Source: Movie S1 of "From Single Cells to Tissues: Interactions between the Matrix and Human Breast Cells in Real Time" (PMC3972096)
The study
The authors seed single cells of the human breast epithelial line MCF10A in 3D gels of collagen type I (1 mg/ml) with 0%, 5% or 50% Matrigel (reconstituted basement membrane). They film the cells and the surrounding collagen for up to five days, and test how gel stiffness and collagen fibre arrangement relate to the shape of the epithelial structures.

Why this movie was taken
It is the 50% Matrigel example; a companion movie shows 0% Matrigel. Single panel, live confocal microscope, 40x water-immersion objective, 37°C. Grey: brightfield, focus-stacked from a z-series. Green: single-plane reflection confocal signal from collagen fibres, label-free; no fluorescent marker is used. One distinct image per hour over about 5 days; the file repeats images (1035 frames, about 134 distinct). The related figure stills begin 3 h after seeding, but the exact time of the first movie frame is not stated. No clock or scale bar is visible in the first and last frames.

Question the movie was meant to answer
In this gel, what happens over five days to a single seeded cell, its shape and the collagen around it?

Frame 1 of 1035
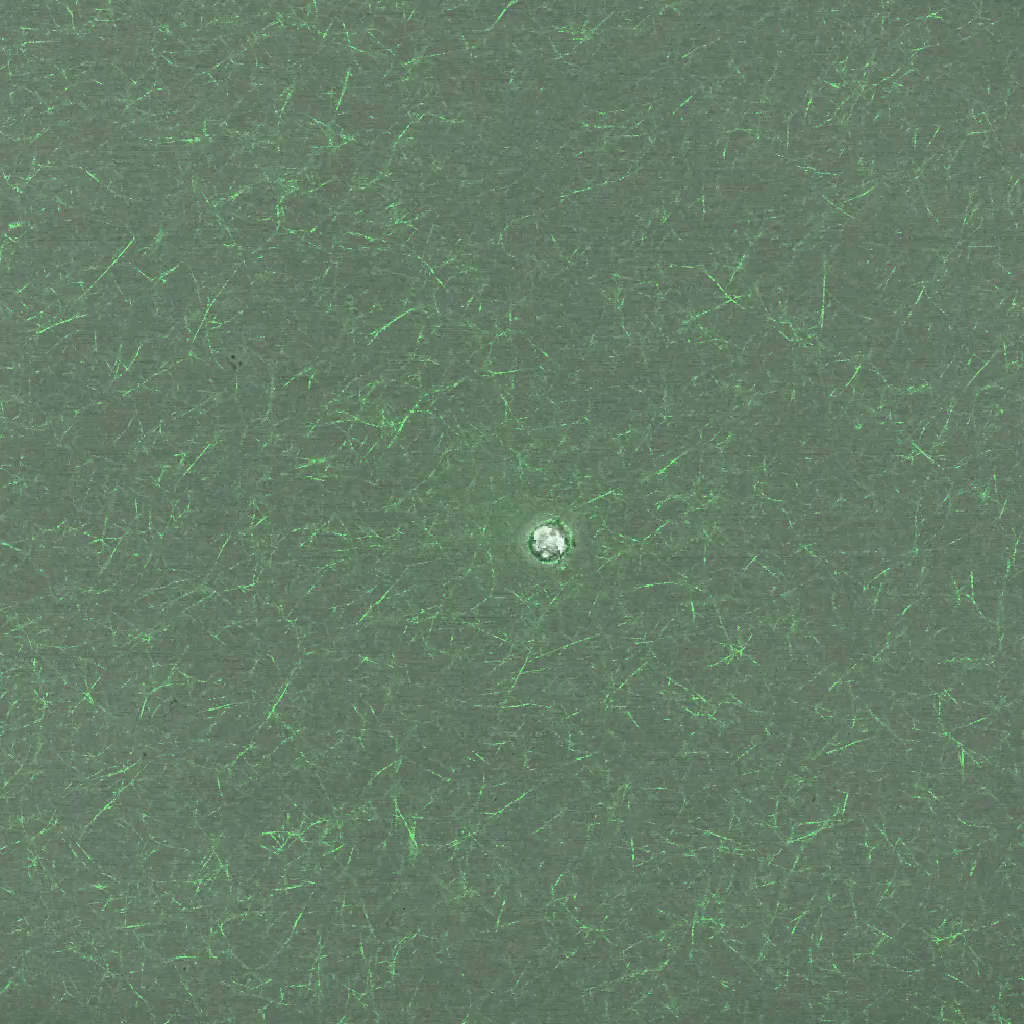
A single MCF10A cell, a non-tumorigenic human breast epithelial cell, sits alone in a gel of fibrous collagen I mixed with Matrigel, which supplies laminin, collagen IV and other basement membrane proteins. In other work, such cells bind laminin and collagen through integrins, pull on the matrix with actomyosin, and divide into clusters held together by E-cadherin; in Matrigel-rich gels they typically form rounded, acinus-like structures, whereas collagen I favours elongated, branching ones. The movie tests which form one founder cell produces here, and whether it reorganises the collagen as it does so.

At the start the cell is still rounded, with a smooth outline and no clear protrusion, as expected of a cell recently detached and embedded that has not yet polarised or visibly gripped the gel. The collagen forms a loose mesh of short, thin fibres running in many directions, with no obvious alignment toward the cell, so there is no sign of traction yet. The thin reflective rim around the cell could be collagen touching it or reflection from the cell surface. Matrigel forms no fibres visible by reflection, so the gaps between fibres are probably filled with basement membrane material rather than empty.

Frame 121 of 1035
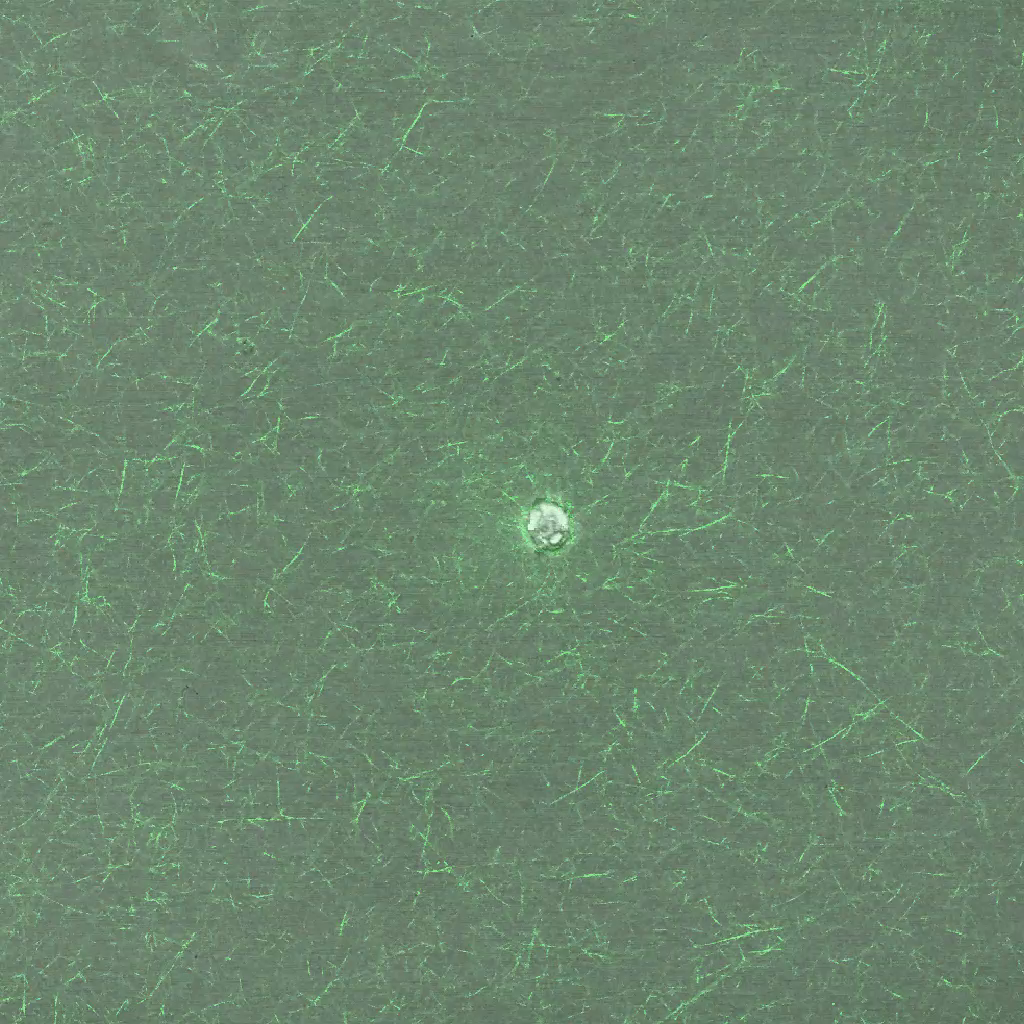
The founder cell is already pulling the gel toward itself while staying single and rounded. This is the ninth of the movie's 69 distinct images, about 8 h in at the stated hourly rate or 14 h if the 69 images span five days; later times give the same two estimates. The wider mesh seems to change completely between images, yet earlier fibre patterns return when the same depth is imaged again, so those jumps are focal shifts. Where depths match, between the fourth and ninth images, fibres one to three cell diameters away have moved inward on all sides by about 6% of a cell diameter, fading to about 1% at five to seven diameters. A displacement centred on the cell and decaying with distance is what traction produces, probably integrin-bound collagen drawn in by actomyosin.

A denser reflective collar hugs the cell, with a few nearby fibres pointing toward it, though its strength varies with the plane imaged. The cell bulged on one side in the image just before this one, then rounded up again, so no lasting protrusion formed. Division is not seen, and its size varies too much between images to claim growth yet. It stays essentially in place.

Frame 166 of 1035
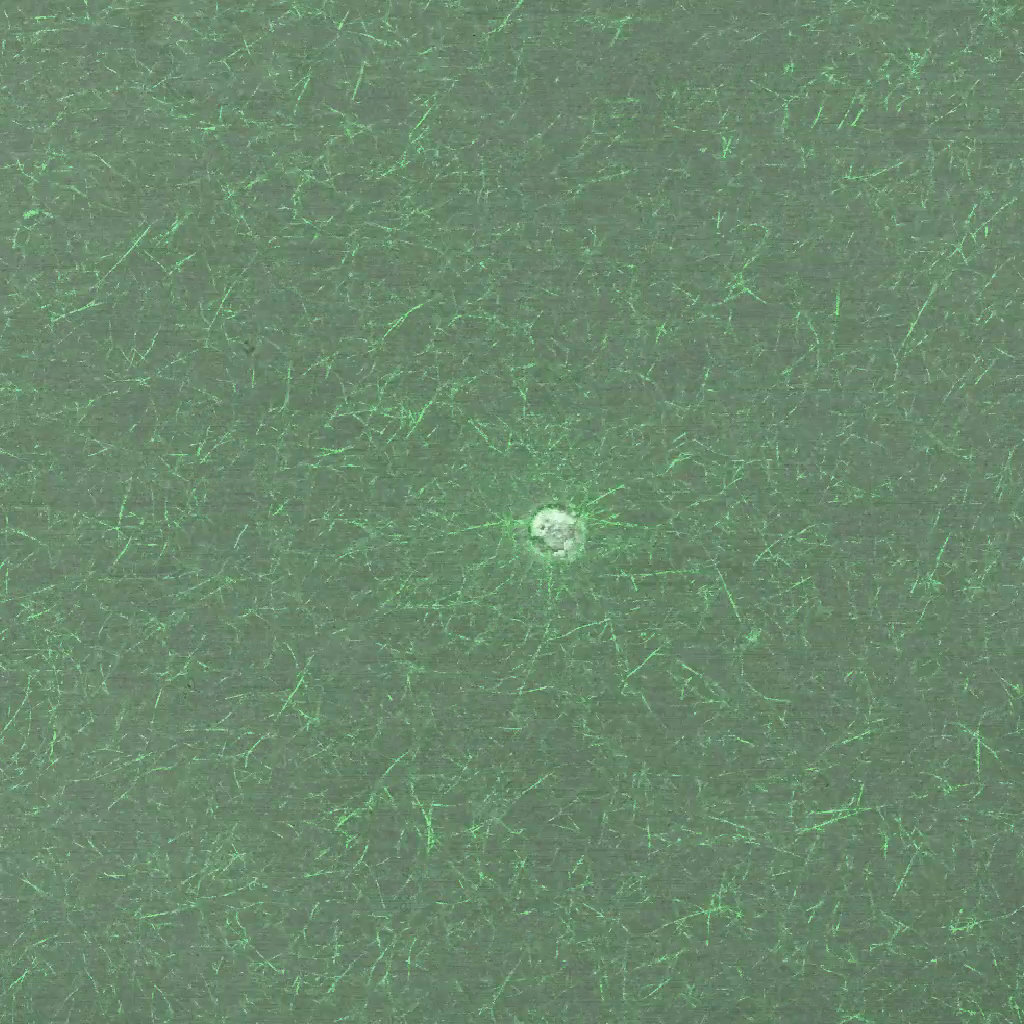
The cell keeps gripping and pulling on the collagen while staying round. By image 11 (10–18 h), straight fibres radiate from it on opposite sides and below, reaching one to two cell diameters out, whereas the distant mesh keeps its mixed orientations. One image earlier, fibres already converged beneath the cell at a different imaging depth, so the pull probably acts around much of its surface. The star at this depth appears in one step as the plane shifts, so it cannot be followed forming here. The preceding two images share a depth, however, and between them nearby fibres moved a further 2–3% of a cell diameter toward the cell. Since the fourth image they have moved in by about 8%, with the movement fading outward. Traction is therefore measured as movement and not only inferred from alignment.

Actomyosin tension passed through integrins would straighten and align fibres this way, perhaps via protrusions too thin to see here. The cell also looks broader and slightly uneven, which could mean growth or early spreading. No dividing furrow or second cell is clear, so division cannot be claimed.

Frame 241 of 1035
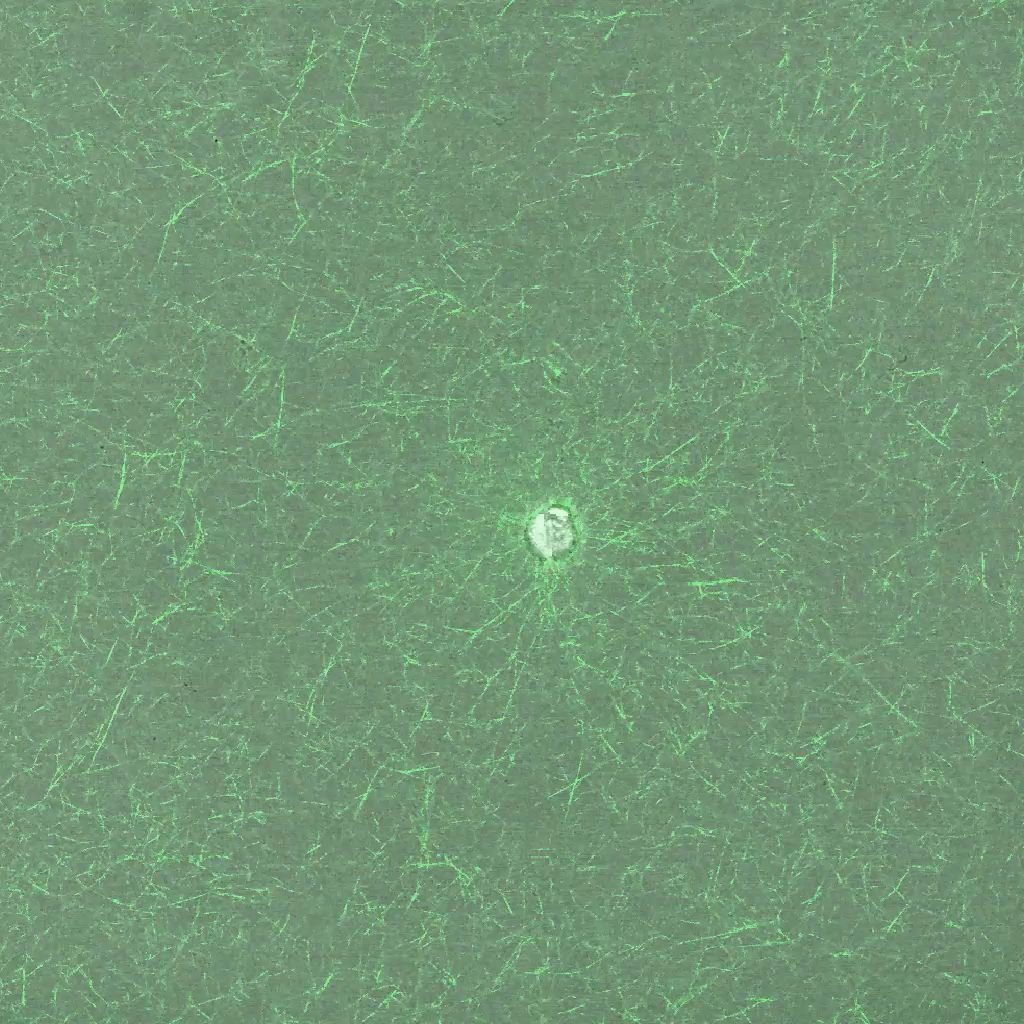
By image 17 (16–28 h) the collagen around the founder is a lasting star, and the phase of net inward pulling seems to have ended. Straight fibres fan out most clearly below and to one side, some reaching three or more cell diameters, while distant collagen remains randomly oriented. The same distant fibres recur in images 12 to 14 and now, and the radial pattern is present each time. Between images 10 and 15, nearby fibres moved inward by another 4% or so of a cell diameter; between images 15 and 17 they moved back out by about 2%. Partial relaxation of actomyosin pull could do this, as could the cell body pushing outward as it enlarges. The fibres stay aligned, so alignment does not by itself report current tension.

The cell briefly became irregular and elongated around image 13, then regained a rounder outline. A dividing or blebbing cell could look like this, but no furrow or second cell is resolved. Its outline is now about a tenth wider than at image 9, so the broadening has lasted and slow growth is likely. The tuft and collar look denser, but this image is brighter overall, so further recruitment of collagen is only probable.

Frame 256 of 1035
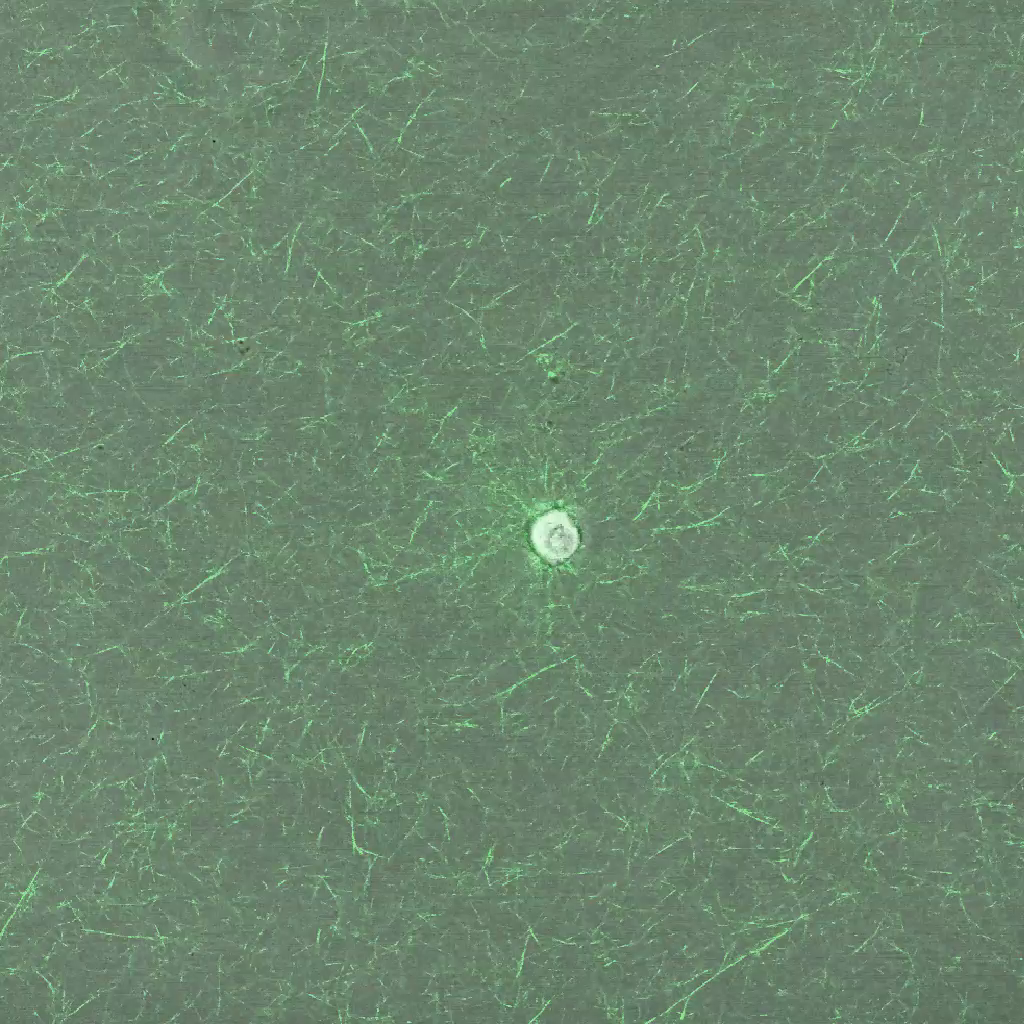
In this single new image (image 18, 17–30 h) the cell stays single, rounded and essentially in place, with no furrow or lasting protrusion. What this moment adds is the geometry of its grip. Short collagen fibres now radiate from the opposite face and flank, where few were seen in the previous image, while the long fan below has shrunk to a thin, broken strand.

The distant mesh has changed as well, so a different depth is being imaged, and the fan's fading cannot be read as the cell letting go. Seeing radial fibres on different sides at different depths supports the idea that integrin-linked actomyosin tension is spread around much of the surface, rather than focused on one front. A dense collar still hugs the cell, consistent with collagen gathered there. The interior looks smoother with one granular patch, but focus-stacking seams in the earlier image prevent reading this as organelle movement or polarisation.

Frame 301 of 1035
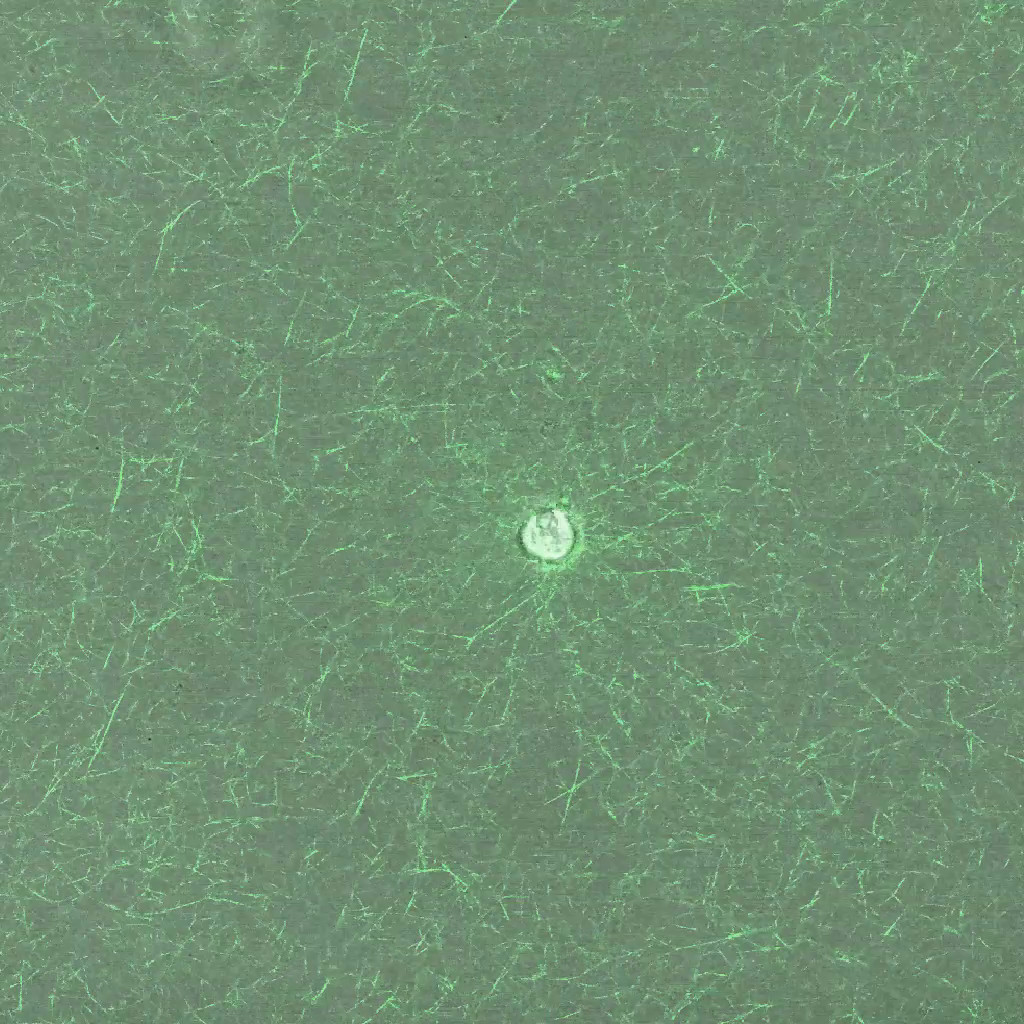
By image 21 (20–35 h) the founder's structure is still round, in place and surrounded by radially arranged collagen, with no furrow or lasting protrusion. Straight fibres radiate from one flank and from below, including a long, forked strand aimed at the cell from more than two cell diameters away. This depth was last seen at image 17 and, before that, at images 12 to 14, and the radial pattern is present each time. Over that span nearby fibres have not been drawn in further: they lie about 2% of a cell diameter farther out than at image 13. The lasting organisation is therefore clear, but the movement now fits partial relaxation or an enlarging cell body better than increasing pull.

The dense collar is most visible below and on one flank, but the intervening images lie at other depths, so fresh recruitment there is unproven. The outline is now wider than at images 17 to 19, continuing the slow growth. One image earlier the cell briefly looked smaller and lobed inside, but its round outline returned; with focus also changing, I would not read this as division or blebbing.

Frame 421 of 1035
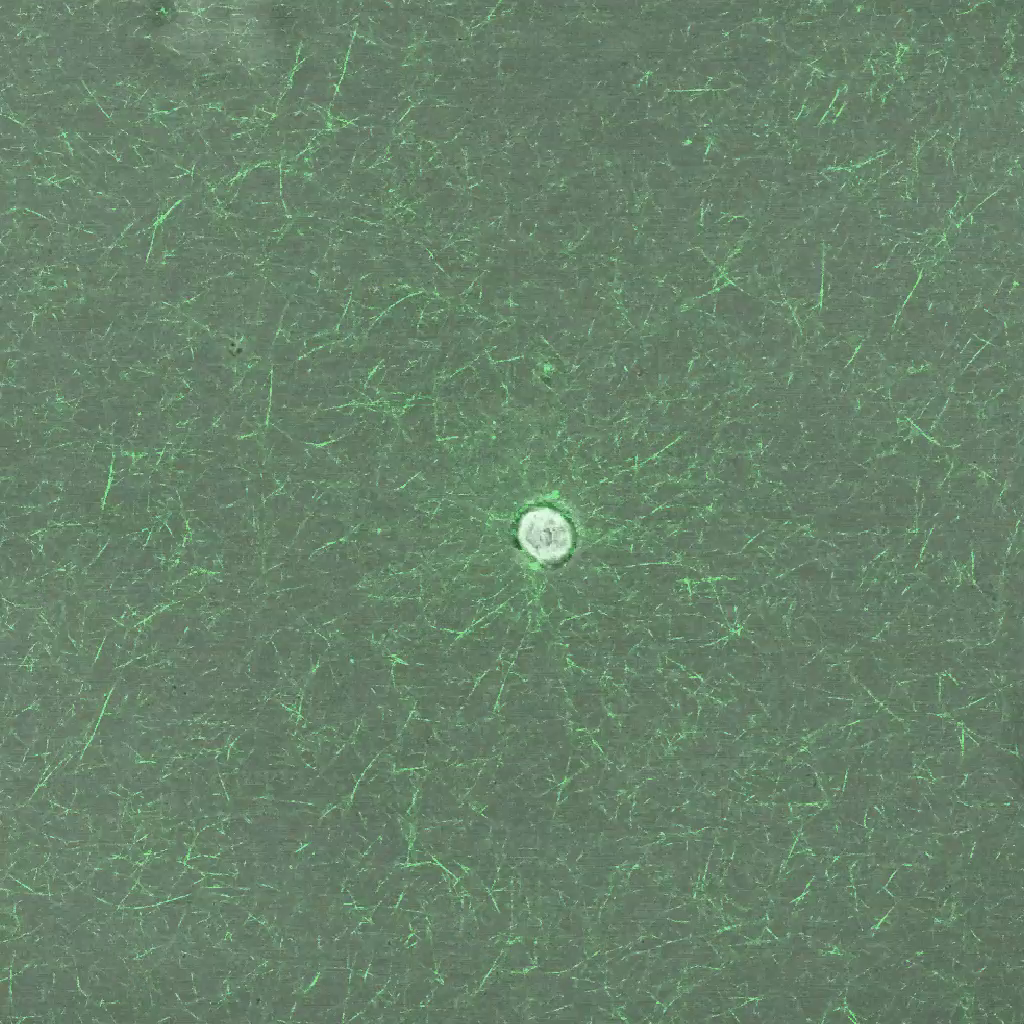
By image 29 (28–49 h) the founder may have begun to become a cluster, though the structure stays compact, round and in place. At image 22 a cleft-like line briefly split it into two unequal lobes. A rounded outline had returned by image 23, and it is now a few per cent wider than at image 21, with darker central markings. Division followed by E-cadherin-mediated compaction of two daughters would fit, especially as the outline keeps widening. Two separate cells are never clearly resolved, however, and a focus-stacking seam could also make such a line, so this is only a possible first division.

The long forked collagen strand seen at image 21 is visible again at a similar depth, still pointing toward the cell, so the alignment has lasted. Fibres near the cell have moved outward by only about 1% of a cell diameter since then. This shows no further pulling and fits gentle displacement by the growing structure or slight relaxation. The collar now looks denser above and below the cell and weaker on the flank where it was strong. Local collagen rearrangement or rotation could do this, but so could a slight depth difference.

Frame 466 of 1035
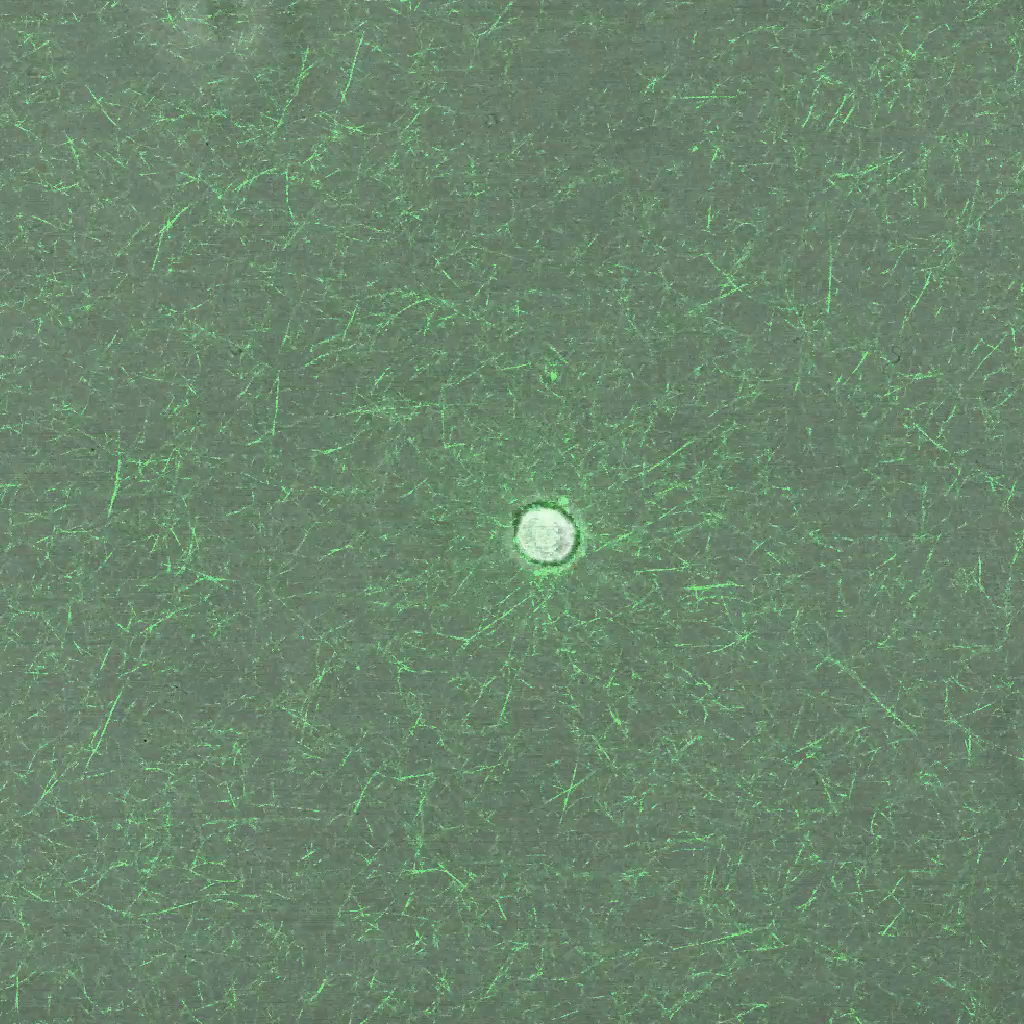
By image 31 (30–53 h) the structure is still compact, round and anchored in one place, and the collagen fan beneath it looks sharper and fuller. Several straight strands now run side by side toward its lower face, where the forked strand and a diffuse tuft were clearest at image 29, and more fibres radiate from one flank. Many distant fibres are recognisable at both times, so the depth is similar. The fan sharpened in one step at image 30 and is still present now, but nearby fibres did not move inward; if anything they lie very slightly farther out. A small plane shift therefore explains the sharper fan better than renewed pulling. The collar now forms a broader arc along the lower face and flank, probably collagen gathered there.

The possible division gains no direct support. Dark central markings and a grey patch at one edge appeared at image 30, then gave way to a smooth, round interior in this image. Two daughters could have compacted, but no boundary separates them, and focus changes explain this equally well. The slightly broader outline continues the gradual widening and is probably growth.

